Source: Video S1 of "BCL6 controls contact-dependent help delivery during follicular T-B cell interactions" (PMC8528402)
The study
The authors ask what the transcription repressor BCL6 does in helper T cells that help B cells form germinal centres. They transfer fluorescent T and B cells into mice, immunize them, and compare T cells with two copies or one copy of the Bcl6 gene by two-photon intravital imaging of inguinal lymph nodes.

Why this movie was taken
It is the control in which both T cell populations have the same genotype (Bcl6+/+) and differ only in fluorescent label. MD4 B cells (specific for HEL) express GFP (green); OT-II T cells (specific for an OVA peptide) express dsRed (red) or CFP (blue). The region is the border between T zone and follicle in the draining lymph node, 36 h after HEL-OVA immunization. The same sequence is played twice, each after a text card (A, B); in the second playback arrowheads mark T-B contacts chosen by the authors. Scale bar 20 µm. The frame interval is not stated.

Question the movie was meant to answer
How do the red and the blue T cells each interact with the green B cells, and for how long do contacts last?

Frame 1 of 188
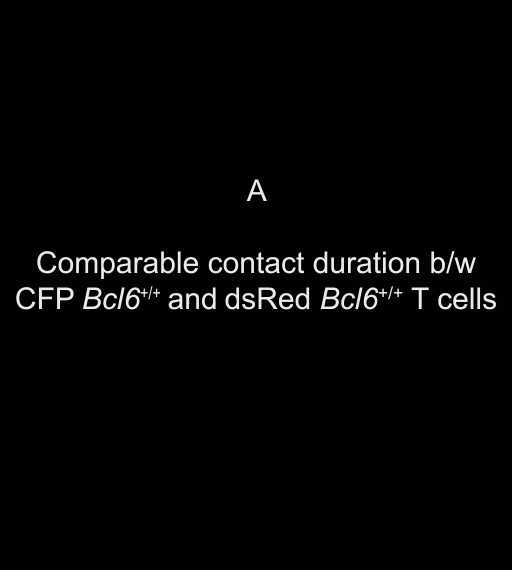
Antigen-specific helper T cells and B cells meet at the border between T zone and follicle, where their contacts help decide which B cells go on to form germinal centres. MD4 B cells (GFP) capture HEL-OVA through their HEL receptor, process it and display OVA peptide on MHC class II. OT-II T cells (dsRed or CFP) recognize that peptide. In other work, activated B cells use CCR7 to move toward this border while activated T cells gain CXCR5, and cognate pairs then stay joined for minutes to hours, often with the B cell leading and the T cell trailing. Antigen recognition, integrins and SLAM-family adhesion hold the pair together while CD40L, cytokines and ICOS signals pass between them. BCL6 rises in the T cells during this early priming and supports the follicular helper programme.

Here both T cell populations carry two Bcl6 copies, so the movie tests whether the fluorescent label alone alters B cell contact; any difference would confound the later gene-dose comparison.

No cells are shown yet: this is a title card, and its "comparable contact duration" is the authors' conclusion. At 36 h, the node should be in early cognate T-B interaction, probably before mature germinal centres exist.

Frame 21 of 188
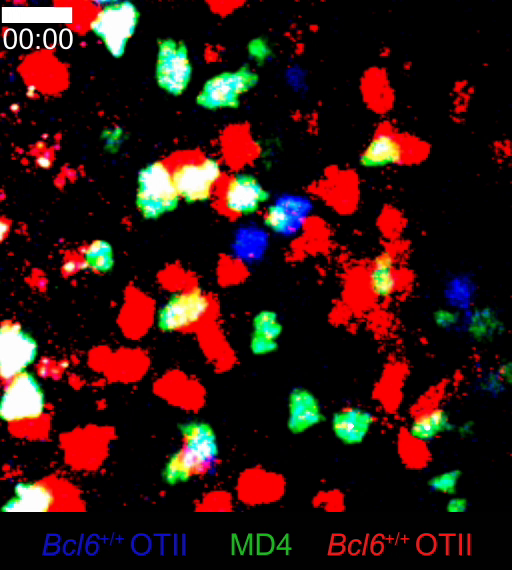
Helper T cells and B cells are already mixing at this border, and many MD4 B cells lie directly against OT-II T cells, as expected if antigen-activated partners have gathered here. This is time zero on the clock, so these contacts formed earlier and their true start is unseen.

Near the centre, a CFP T cell presses against a small MD4 B cell, while another CFP T cell beside it has no clear B cell partner. Several dsRed T cells also abut B cells. One is drawn out into a long body behind its B cell, a shape that fits a T cell trailing its partner, though only movement can show that. Other B cells stand alone, probably searching or between partners.

dsRed T cells far outnumber CFP T cells, so contact duration is a fairer comparison than contact number. The mixed signal over many B cells may be spectral bleed-through or cells stacked in depth, so overlap alone does not prove a synapse.

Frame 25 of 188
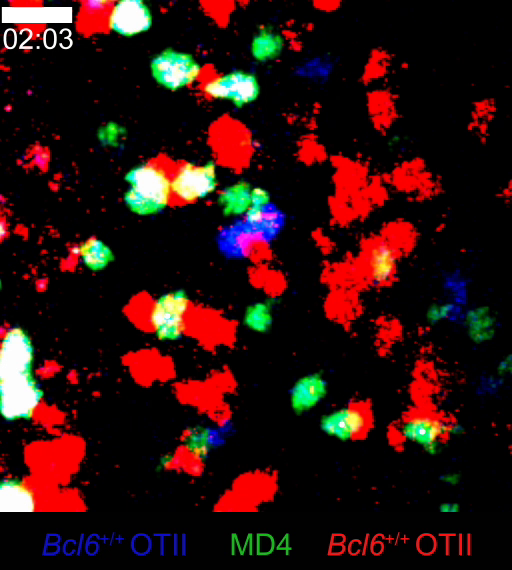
Helper T cells are making and breaking B cell contacts within minutes, while some pairs hold throughout. The central CFP T cell keeps its small MD4 B cell for all 2 min, though both change shape and drift toward the second CFP T cell, which they now touch. A dsRed T cell leaves the neighbouring B cell by about 1.5 min, apparently crossing above or below that second CFP cell. Nearer the lower edge, another dsRed T cell reaches a B cell and presses against it between 1 and 2 min, giving a contact with a visible start.

One B cell becomes flanked by two dsRed T cells, probably competing for or sampling the same peptide-MHC. It barely travels, and the long body behind it shortens and separates, so my trailing-partner reading is not supported; it may have been two T cells.

Brief encounters probably reflect scanning, and lasting ones stronger TCR and adhesion signals. The upper-right B cell fades, probably leaving the imaged depth, so its contact's end is unknown.

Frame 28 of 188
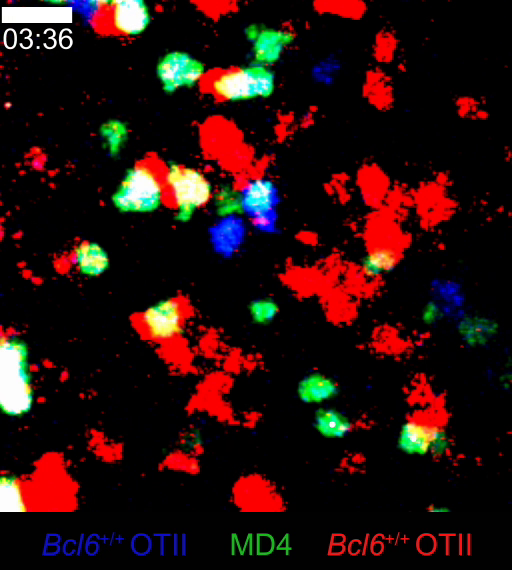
Some cognate pairs stay joined while T cells around them keep trading places, so strong adhesion in a pair coexists with scanning nearby. The central CFP T cell holds its small MD4 B cell throughout, now overlapping it more broadly, as the second CFP T cell separates; their T-T contact was brief and probably incidental. A dsRed T cell also remains lodged between two B cells upper left of centre, perhaps engaging both.

The B cell flanked by two dsRed T cells barely moves, but its right-hand neighbour breaks up and draws back while a third dsRed T cell arrives from below. This favours serial sampling of one antigen-presenting B cell, though depth overlap could mimic contact. The dsRed T cell that left the central group crawls on at roughly 6 µm/min, suggesting no stop signal has arrested it.

Near the lower edge, a dsRed T cell dwindles beside its B cell over about 1.5 min. It has detached or slipped out of depth, making that end ambiguous.

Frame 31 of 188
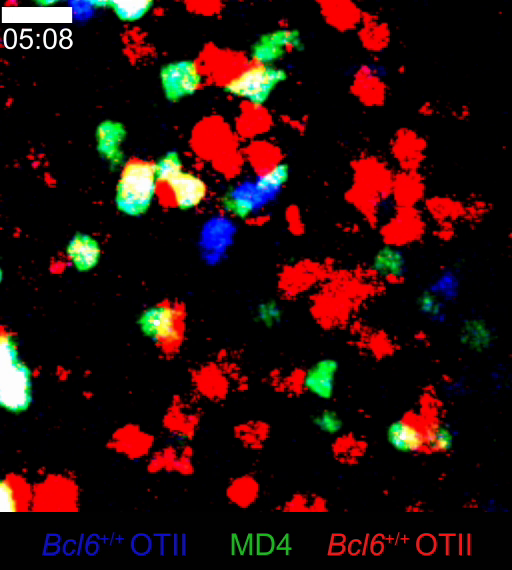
Helper T cells can hold one B cell while touching another, so contacts here are not strictly one-to-one. The central CFP T cell keeps its small MD4 B cell for the whole interval, but the B cell shifts from lying over it to one end. By about 4:37 the T cell also overlaps a dimmer MD4 B cell at its other end, and by 5:08 it is stretched between the two. It is probably testing a second antigen presenter, though stacking in depth could mimic that contact. A dsRed T cell now abuts the first B cell's free end, so competition for that B cell is possible.

To the right, a dsRed T cell pulls off a small, nearly stationary B cell between about 4:07 and 5:08. The formerly flanked B cell no longer has a dsRed T cell on each side: from 4:37 dsRed signal covers more than half of it but projects only from its right. The left partner has either left or slid across to join the right one, so this B cell remains engaged but by which T cell is unclear.

The second CFP T cell drifts only about 2 µm/min without a visible B cell, so slow movement alone does not prove B cell engagement.

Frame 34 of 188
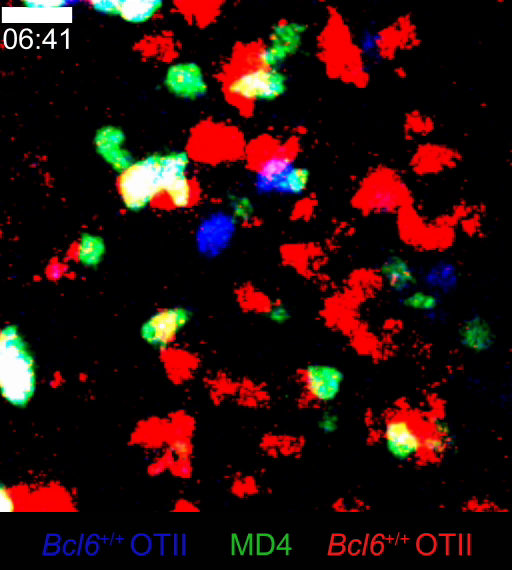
Helper T cells are resolving shared contacts back to single partners, and the stable pair outlasts its side encounters. The central CFP T cell lets go of the dimmer MD4 B cell between 5:39 and 6:10, yet keeps its first B cell, now for at least 6:41. Its stretched body shortens as the pair drifts off together. This fits brief testing of a second antigen presenter while stronger TCR and adhesion signals hold the original one. The abutting dsRed T cell now overlaps mainly the CFP T cell, weakening the idea that it was competing for that B cell.

The dsRed T cell lodged between B cells loses its left partner by about 6:10 and stays with those on its right. The formerly flanked B cell also comes down to one partner: the dsRed body on it lengthens and by 6:41 resolves into two T cells, one moving off and the other still lying over more than half of the B cell. They were probably stacked, though a recent division is not excluded; either way this B cell stays engaged. Lower down, another dsRed T cell reaches a B cell at about 5:39 and is still beside it at 6:41, a contact with a visible start.

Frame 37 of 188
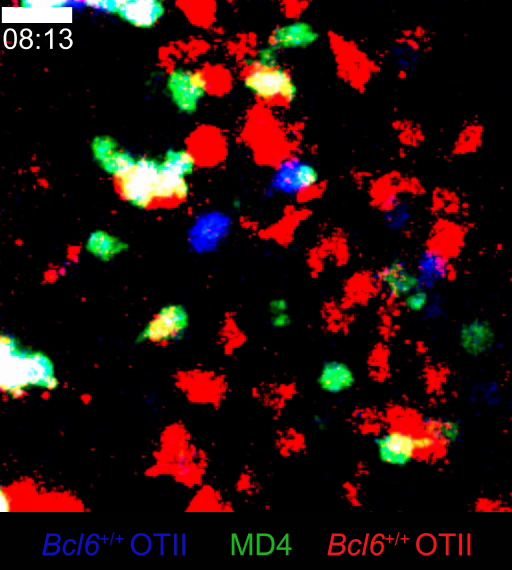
Helper T cells keep redistributing among B cells, and one dsRed T cell appears to pass directly from one partner to another. In the upper part of the field it pulls away from a B cell, rounds up between two B cells by 7:42, and at 8:13 presses against the neighbour that had stood alone. Such serial engagement would let one T cell compare peptide-MHC on several B cells. dsRed signal still overlaps the first B cell, so a second T cell may remain there, or this may be bleed-through.

Two small dsRed contacts lower in the field that began at about 5:39 are clear by 7:42, after roughly 1.5-2 min each, as expected of scanning. The formerly flanked B cell behaves differently: the T cell that moved off it keeps going, while its remaining dsRed T cell stays over about half of it throughout.

The central CFP T cell keeps its B cell for at least 8:13. The dsRed T cell above overlaps it less, while another reaches the B cell's free side from below by 7:42. Competition for that B cell is possible again, yet the original bond holds, consistent with sustained TCR and adhesion signals.

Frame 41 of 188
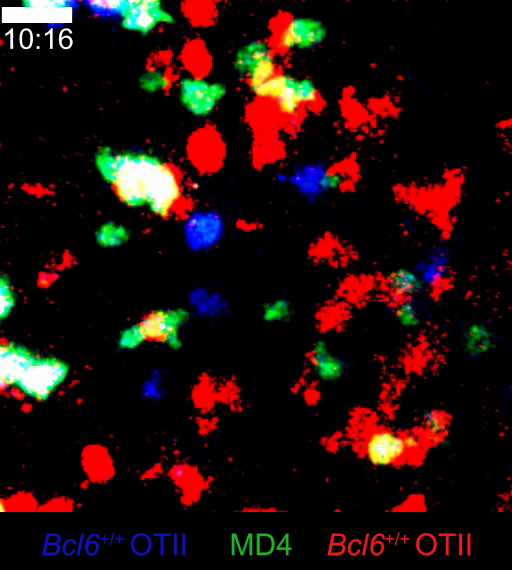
The central CFP T cell still holds its B cell after at least 10 min, now as part of a bridge in which a dsRed T cell touches the B cell's opposite face. The B cell dwindles from 8:44 onward, most likely sinking out of the imaged depth, so the coming end of this contact may be only apparent. The CFP T cell drifts about 5 µm toward it and by 10:16 has a thin rear process, a polarity that fits being drawn along by its partner.

The dsRed T cell that seemed to switch partners slides from its new B cell's side to its top by 9:15, then rounds off with at most an edge in contact by 10:16. Roughly 2 min of sliding without a firm hold suggests scanning with weak TCR and adhesion signals.

Farther toward the lower edge, the formerly flanked B cell draws out a thin tail past its dsRed T cell at 8:13, and the tail swells into a second lobe by 9:46. The T cell now sits between the two lobes, so one B cell is probably wrapping around its partner and enlarging the contact. Two CFP T cells enter the imaged depth nearby, neither clearly partnered.

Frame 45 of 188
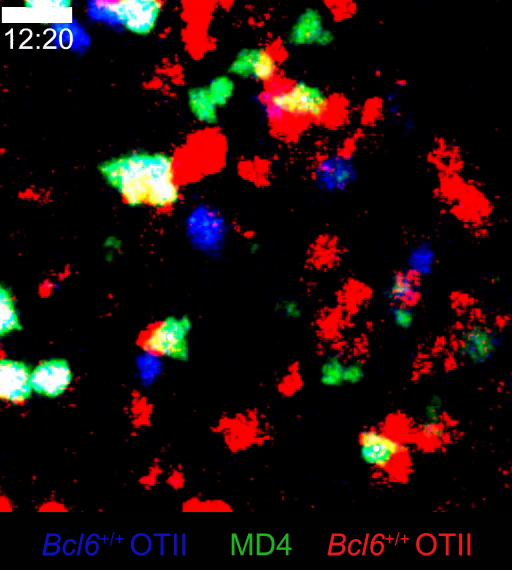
Helper T cells are starting and ending B cell contacts while the central pair appears to persist. The central CFP T cell moves about 8 µm with MD4 B cell signal over it that shrinks to a small patch by 12:20, so the pair has probably lasted about 12 min, though stacked depth makes this less secure. The dsRed T cell on that B cell's far side draws away, undoing the bridge.

Farther left, a dsRed T cell reaches toward a large B cell at 10:47 and is broadly pressed against it by 12:20, a contact with a visible start. The dsRed T cell that had been sliding over its new B cell moves clear by about 11:49, supporting brief scanning.

Nearer the lower edge, the B cell wrapped around its dsRed T cell draws its far lobe back in by 11:49 and becomes compact, with the T cell left against one side and still overlapping about half of it. The pair, on a B cell that has been occupied since the start, outlasts this change of shape, consistent with firm adhesion. A CFP T cell closes in and touches this pair at 12:20, mainly on the T cell's side, so B cell engagement is unproven.

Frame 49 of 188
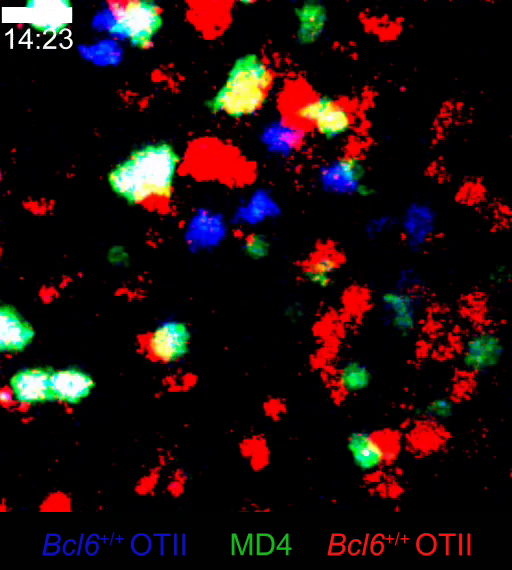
Helper T cells are again letting go of some B cells while other pairs persist. The dsRed T cell that pressed broadly onto the large B cell narrows its attachment to a tip by about 13:52 and is almost clear at 14:23. With its start seen near 10:47, this contact lasted roughly 3 min, suggesting it never gained the signals needed for stable adhesion. Another dsRed T cell stays at that B cell's lower margin.

Just above, a dsRed-associated B cell and its two-lobed neighbour draw together and compact by 14:23, with dsRed overlap spreading across both. A T cell may be wedged between them, but stacking could look the same. Nearby, a CFP T cell emerges from a dsRed T cell-B cell cluster, which remains intact.

MD4 signal over the central CFP T cell falls to the background level of an unpartnered CFP T cell at 12:50, then returns over its body from 13:21 and at its edge by 14:23. The B cell most likely dipped out of the imaged depth and came back, but a new B cell rising into view is possible. The CFP T cell at the lower-left pair slides along the underside of its B cell and by 14:23 is only a trace at the far edge, probably passing beneath, while the dsRed T cell stays.

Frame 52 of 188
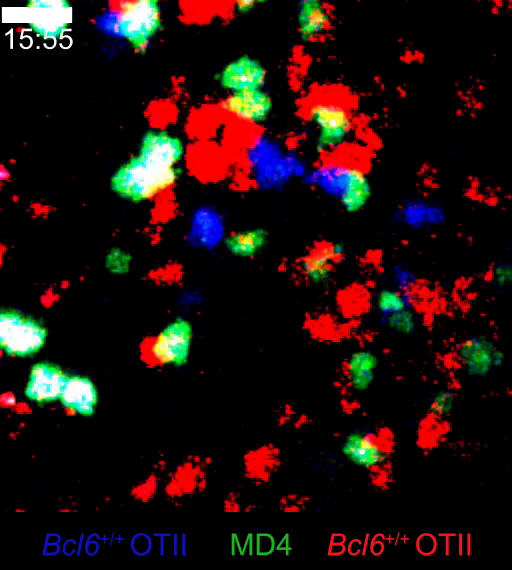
The central CFP T cell appears to hold the same MD4 B cell beyond 15 min: GFP signal at its edge grows into a distinct B cell body capping one end. At 14:54 this signal is in two parts, one over the T cell and one beside it, which join by 15:25. This fits the partner rising back into the imaged depth, although a second or substitute B cell is not excluded. A dsRed T cell moves onto the upper side of this pair by 15:55, again crowding the bond without visibly breaking it.

Above, a dsRed T cell slides out from the compacted B cells, starting at 14:54, while they separate into two lobes. Its emergence supports a real T cell having lain against or over them, rather than bleed-through alone. It still touches the lower lobe.

Two CFP T cells without clear B cell partners converge and overlap by 15:25, the lower moving roughly 7 µm/min, probably still searching. The resting CFP T cell near the centre stays put while a dim B cell closes on it, from about 6 µm away at 14:23 to less than 1 µm at 15:55.

The CFP T cell passing the lower-left pair lies against its B cell's far edge at 14:54, then separates by 15:55, so brief B cell sampling is possible. The pair's dsRed T cell stays attached.

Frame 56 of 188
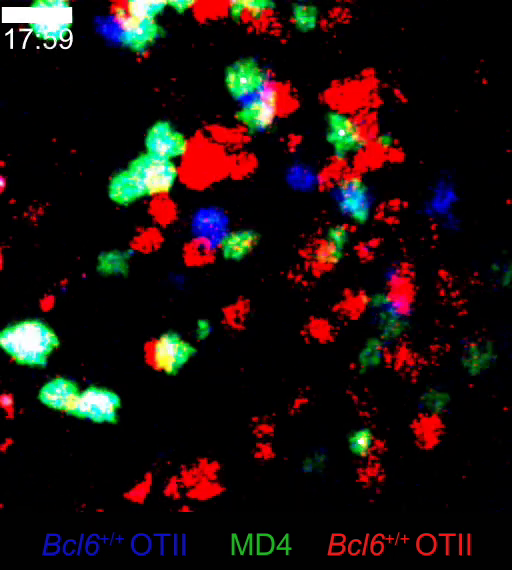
Two CFP T cells that had crowded together now part, and one goes straight to B cells, so T-T contact did not stop the search. From the overlapped pair, one T cell stretches upward at 16:26, reaches the lower lobe of the two-lobed MD4 cluster by 16:57, then moves in at roughly 10 µm/min. By 17:59 it appears wedged between the lobes, a contact with a visible start. dsRed signal already at the lower lobe spreads over it at 16:57 and slides to its outer side, so both T cells may be sampling one antigen presenter, though stacked depth could mimic this. The other CFP T cell rounds up without a B cell.

A second CFP contact also begins in view: the dim B cell drifts up to the resting CFP T cell and abuts it from about 16:57. The T cell barely moves, so here the B cell seems to have come to the T cell.

The central CFP T cell now overlaps its B cell almost completely, extending the apparent bond to about 18 min, subject to the earlier identity gap. The lower-left dsRed T cell-B cell pair also persists. Both labels therefore mark T cells capable of sustained contact, consistent with strong TCR and adhesion signals in these pairs.

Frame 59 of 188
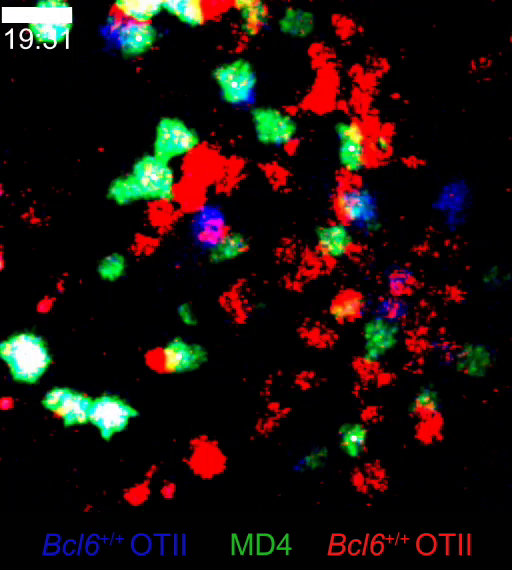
Helper T cells can sample two B cells and then keep one. The CFP T cell wedged in the two-lobed MD4 cluster bridges both B cells at 18:29, hangs on to the lower one by a narrowing attachment at 19:00, and by 19:31 overlaps only the upper one. The lower B cell is now clear of it, which shows that the lobes were two separate cells. The dsRed T cell on that lower B cell pulls away by 19:00. It covered that B cell for about 2 min, or touched it for about 4 min if it is the dsRed T cell that emerged there at 14:54. Probably the CFP T cell got stronger TCR and adhesion signals from the upper B cell, though the B cells' own motility may have pulled the trio apart.

The central CFP T cell still overlaps its B cell, extending the apparent bond beyond 19 min despite a dsRed T cell crowding its flank. The resting CFP T cell keeps its dim B cell against it. The lower-left dsRed pair also holds, but its overlap narrows as the B cell elongates away from the T cell, consistent with the B cell leading. The unpartnered CFP T cell fades by 19:00, probably leaving the imaged depth.

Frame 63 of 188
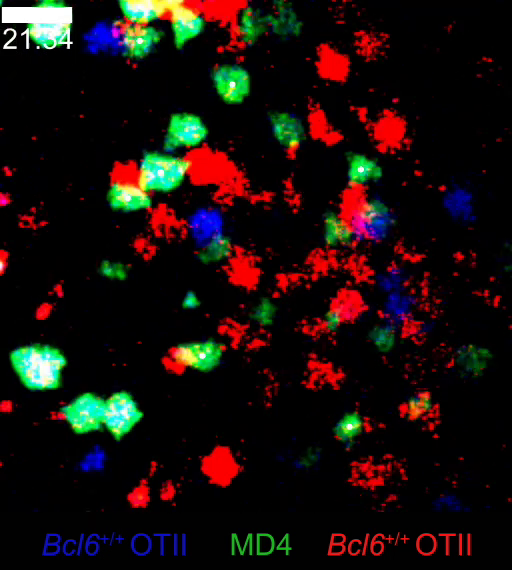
A helper T cell threads between two touching MD4 B cells, gaining access to both. In the large cluster left of centre, a dsRed T cell pushes into the seam between them by 20:33, is stretched through it at 21:04, and bulges out on the far side at 21:34, still against both. It passes through in about a minute, so this looks like scanning on the move rather than arrest.

The CFP T cell that kept the upper B cell shrinks to a sliver by 20:02 and is gone by 20:33. Its visit to the two B cells lasted about 3.5 min, of which some 2-2.5 min were with the upper one, and its steady dimming without stepping away suggests it slipped out of depth, so the true end is unseen.

Farther right, a B cell loses one dsRed T cell by about 20:33 and meets the dsRed T cell crowding the central CFP pair, which also abuts a B cell below. The central pair still overlaps beyond 21 min, and the resting CFP T cell still holds its dim B cell. The lower-left pair shifts about 5 µm with its B cell ahead and its dsRed T cell behind, strengthening the B cell-leading interpretation.

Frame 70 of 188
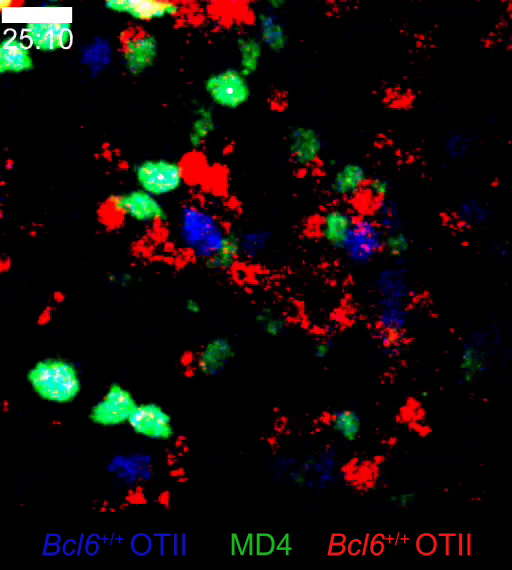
The central CFP T cell finally appears to lose its long-held MD4 B cell. The B cell slides off the T cell's outer flank between 22:05 and 22:36, touches only its edge at 23:38, and is apart from 24:08. If this is the same B cell as before the loss of signal at 12:50, the bond lasted about 24 min with an unseen start; if not, two bonds of roughly 12 and 10 min followed each other. The dimming B cell may also be sinking, but its sideways shift favours true detachment, probably as TCR and adhesion signals wane. The T cell now abuts the B cell on its other side, which a dsRed T cell reaches by 24:39, so shared sampling resumes.

In the left cluster, the dsRed T cell that threaded the seam leaves the upper B cell by 23:38 and keeps the lower one, resolving a double contact. Nearby, the resting CFP T cell holds its dim B cell throughout, while a dsRed T cell joins it at 22:05 and has nearly withdrawn by 25:10, a visit of about 3 min.

The lower-left dsRed T cell shifts from broad overlap to a narrow edge contact at 22:05 and keeps it until about 24:08. Both cells then fade to fragments lying side by side, so this end is probably a loss of depth and not a clear detachment.

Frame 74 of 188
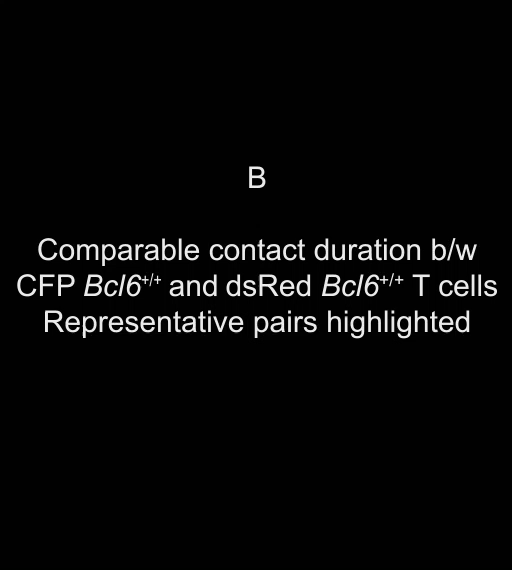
Helper T cells still hold several B cells when the first playback ends at 26:43, so these contacts have unseen ends and their true lifetimes are longer than the recording shows. In the left cluster, a dsRed T cell stays broadly pressed to the upper B cell, its body stretched away from it. At the lower B cell's tip, dsRed signal first sits below, then extends upward toward a second dsRed patch that arrives from 25:41. Either the partner elongates or a new T cell takes over the tip. The resting CFP T cell keeps its dim B cell at its flank, about 10 min after that contact began, with only a hairline gap at the very end, while a dsRed T cell moves over it from 26:12, which may be crowding or stacked depth.

The central CFP T cell also still abuts its replacement B cell. Lower down, faint dsRed fragments stay near the dim lower-left B cell, so whether that pair has parted cannot be decided at this depth.

The new card shows no cells. Both labels marked brief and lasting contacts, compatible with the authors' conclusion, but the few CFP pairs seen cannot establish equal durations.

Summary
Antigen-specific B cells display OVA peptide at the follicle border. OT-II helper T cells sample them, and stronger TCR and adhesion signals probably decide which contacts last. Contacts had already formed at 0:00, and some pairs stayed together while neighbouring T cells came and went. A CFP T cell kept an MD4 B cell until about 24:08; the B cell's signal shrank after 8:44, vanished at 12:50 and returned from 13:21, so this is one bond of about 24 min or two of roughly 12 and 10 min. It briefly tested a second B cell at 4:07-6:10. A resting CFP T cell was reached by a dim B cell at about 16:57 and was still beside it at 26:43, some 10 min later. The lower-left B cell carried dsRed T cells from 0:00: two flanked it at first, one alone remained from 6:41, the B cell wrapped around it at 8:13-11:49, and overlap stayed broad to 21:34; its end is ambiguous. Near the lower right, a B cell kept touching a dsRed T cell group from the first minute until at least 16:00, though individual T cells were not resolved. Shorter visits included dsRed contacts of roughly 1.5-2 min (from 5:39) and 3 min (10:47-14:23), and a CFP visit of about 3.5 min (16:57-20:33, probably lost from depth). T cells also threaded between touching B cells near 17:59 and 20:33-21:34. Several contacts were unfinished at 26:43.

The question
Partly. T cells of both labels scanned, shared and kept B cells. Lasting CFP contact is supported by frames 31 (5:08), 56 (17:59) and, for the resting T cell, 70 (25:10); a lasting dsRed pair by frames 34 (6:41), 45 (12:20) and 63 (21:34). The second playback repeats the same sequence and pauses at 6:41, 7:11 and 7:42 with two arrowheads, on the central CFP pair and the lower-left dsRed pair. These are the longest clear pair of each label, each lasting 20 min or more if the CFP partner is one B cell, with both starts unseen. Brief contacts of roughly 2-4 min also occurred with both labels. I saw no obvious effect of label, compatible with the authors' "comparable" conclusion on the cards (frames 1 and 74); the study's companion border movie comparing Bcl6+/+ with Bcl6+/- T cells carries the same wording. Equal duration is not shown: CFP T cells are few, many starts or ends are unseen, dsRed signal dims over time, and depth overlap or bleed-through can mimic contact.

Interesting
1. A CFP T cell near the centre moves only about 5 µm between 5:08 and 26:43. For the first 10 min or so it has no visible B cell, and then a B cell comes to it. An unlabelled dendritic cell may be holding it, or a B cell out of depth. Moderate confidence in the arrest, low in its cause. Label dendritic cells with CD11c-YFP, spectrally separated from GFP, image a deeper volume, and block MHC class II.

2. Helper T cells touch two B cells, then return to one. They may compare peptide-MHC levels. Moderate confidence in the behaviour, low in the reason. Mix B cells loaded with high and low peptide doses, image T cell calcium, and resolve contacts in three dimensions.

3. MD4 B cells often touch each other, as in the clusters at 12:20 and 17:59, and a "two-lobed" B cell in the upper cluster proved to be two cells at 19:31, whereas the two-lobed cell at 10:16 was probably one cell wrapped around its T cell. The touching B cells could be recent daughters, adherent neighbours or crowded antigen-bearing cells. Moderate confidence in close association, low in its cause. Use a division dye or multicolour lineage labels, and block LFA-1.

